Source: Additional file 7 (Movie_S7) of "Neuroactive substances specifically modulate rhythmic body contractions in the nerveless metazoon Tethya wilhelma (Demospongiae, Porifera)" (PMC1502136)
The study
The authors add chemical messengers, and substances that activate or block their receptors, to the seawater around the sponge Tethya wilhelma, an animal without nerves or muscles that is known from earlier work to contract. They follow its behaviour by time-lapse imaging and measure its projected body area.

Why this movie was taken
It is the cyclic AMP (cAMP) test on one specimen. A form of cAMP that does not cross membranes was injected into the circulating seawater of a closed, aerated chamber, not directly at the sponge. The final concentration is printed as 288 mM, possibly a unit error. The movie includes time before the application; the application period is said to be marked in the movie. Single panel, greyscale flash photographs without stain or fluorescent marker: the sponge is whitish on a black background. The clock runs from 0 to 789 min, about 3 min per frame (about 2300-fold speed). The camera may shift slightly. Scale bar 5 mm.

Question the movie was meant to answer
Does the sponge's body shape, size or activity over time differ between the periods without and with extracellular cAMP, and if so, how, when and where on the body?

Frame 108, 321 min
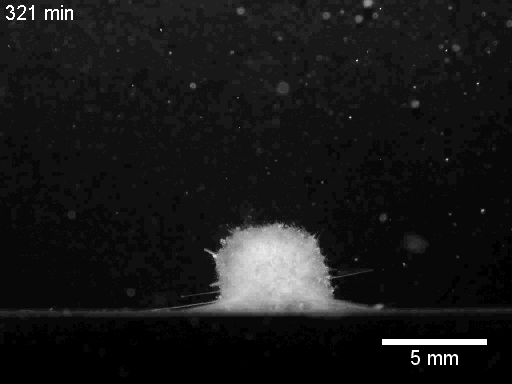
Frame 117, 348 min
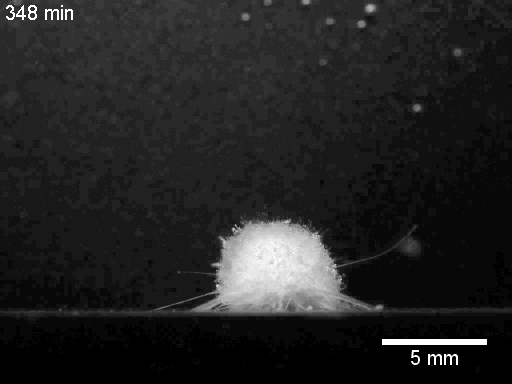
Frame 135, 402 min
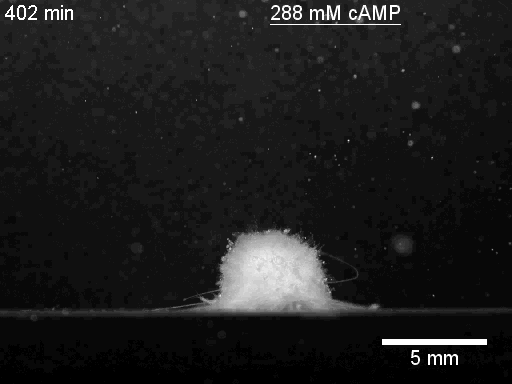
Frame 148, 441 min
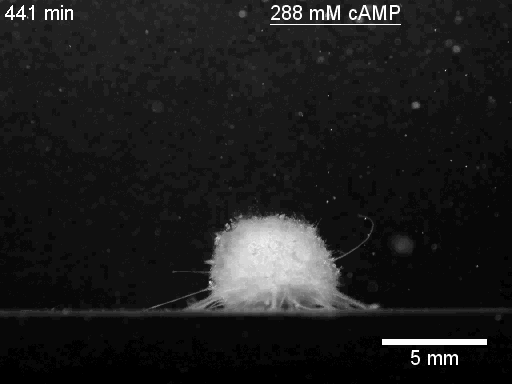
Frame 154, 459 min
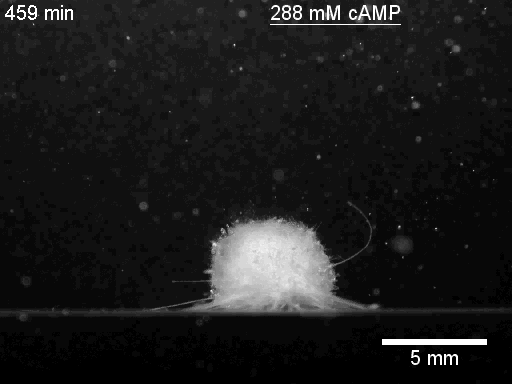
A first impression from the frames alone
Swelling deficit appears to begin before the cAMP mark. Frames: at 348 min, about 20 min after the fourth minimum, the top is roughly 0.3 mm lower than at 135 min, about 20 min after the second minimum. At 360 min it is still about 0.1-0.25 mm lower than at 45 and 246 min, which are at similar stages. The mark appears only at 369 min, and at 381 min the height is almost unchanged. The apex at rest also seems to drift slightly downward over the untreated rests. Inference: the small rested body attributed to cAMP may have begun with the late fourth cycle, with stopped circulation, or with a slow drift that exposure merely continued. This weakens the strongest size effect in the movie. An application earlier than the printed mark is also possible.

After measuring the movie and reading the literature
Pre-cAMP size deficit coincides with a camera move
In this one specimen the sponge looks 3-4% smaller before the cAMP mark, but the shortfall opens in the single 3-minute step in which the camera view moved, and the sponge otherwise keeps refilling at a near-normal rate until the mark, when it stops.

Tethya wilhelma contracts and slowly refills about every 100 minutes. The first reader saw that the fourth refilling looked short before the cAMP label appeared and asked whether the small body credited to cAMP began earlier.

The shortfall is there, in one specimen and one refilling against three untreated ones. By the mark at 369 min the fourth lags by about 0.11 mm (mid-rise alignment) to 0.2 mm (minimum alignment) in height and 3-4% in area. Width shows no deficit.

Its timing points to the camera. Between 339 and 342 min apparent growth fails: area -0.05 mm2, height -0.67 px, outside 15 of 15 comparable intervals in the earlier cycles. In that same interval the floor, its speckles, a defocused blob and three static bubbles all jump by different amounts. Floor features suggest an image 3% smaller at 342-351 min and 1.7% smaller later; using this, the pre-mark area deficit vanishes while a post-mark one remains.

Several measurements limit this. Bubbles shrink only 1-1.8% and recover after 354 min. The view partly returns, and summed over camera-change intervals alone only about half of the missing area and a third of the missing height is explained; setting aside the duplicated frame as well, all of the area and about two thirds of the height is, but a one-frame change in phase alters these shares. Height was already slightly behind at 333-336 min, and a residue of about 0.07 mm survives correction. A small real deficit therefore remains possible.

Stopped circulation is not supported: the step precedes the clear frames, and growth continues through them. Expansion ends at about the mark, with the floor position constant, and stays flat until contraction begins about 20 min later. That is one event; the other cAMP specimen contracts at once (Fig. 7a), and cAMP, acidification and handling were not separated.

Of five other movies, the nicotine specimen clearly loses 6% of resting area before its mark with no detected floor shift; adrenaline is equivocal and three have too few cycles. Spontaneous decline does occur.

The paper plots the kink and the incomplete refilling in Fig. 7b without comment, and the movie caption admits camera shifts. It claims no amplitude effect for cAMP, so its main conclusion is little touched; the comparison of size after washing is weaker, because the view changes there too. My verdict is a probable measurement artefact with a possible minor biological part.

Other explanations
1) A truly smaller or slower fourth refilling before the mark, without chemical (25%). For: height is already -0.06 to -0.11 mm at 333-336 min, before the jump; part of the height deficit stays outside the camera intervals; the nicotine specimen shows a spontaneous 6% fall with no detected floor shift. Against: the pre-jump lag is close to the spread and depends on timing of the minimum (mid-rise alignment removes it for area); growth between camera changes is near normal. 2) Stopped circulation or clearing water (8%). For: specks vanish and background jumps from 21.8 to 36.9 at 345 min. Against: the step at 342 min precedes this, and raw height then grows 10.6 px to 366 min against 8.8-8.9 at equal stage. No stop-flow test. 3) Application earlier than printed (3%). Against: Fig. 7b has the same time and growth ends there. 4) Slow apex drift (4%): rests fall only about 0.03-0.04 mm per cycle, too little.

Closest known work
PMC1502136 (opened): nearest; plots the same curve and admits camera shifts, but does not link the two; its Fig. 2b shows a similar pre-nicotine decline of rest area (about 63 to 60 mm2). New here is only the link between the kink and the camera step. PMC3890488 (opened, passages on flow): oscular cilia as flow sensors in Ephydatia, blocking them reduces the inflation-contraction response; no stop-flow refilling deficit in the passages read. PMC4237394, PMC5157188, PMC3236749, PMC11883242: search openings only, not opened; nothing matching seen.

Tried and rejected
Phase correlation of the floor band gave zeros everywhere. Blob centroid tracking was contaminated by specks. Right-floor windows lack texture. Affine body-texture fits scatter up to 6-7% and give no absolute scale. Floor matching in S3 and S6 was unreliable. One exact scale correction was dropped because floor and bubbles disagree after 354 min. My first statement that nearly all the missing area at the mark comes from the camera intervals was dropped: it holds only if the duplicated frame is set aside too.

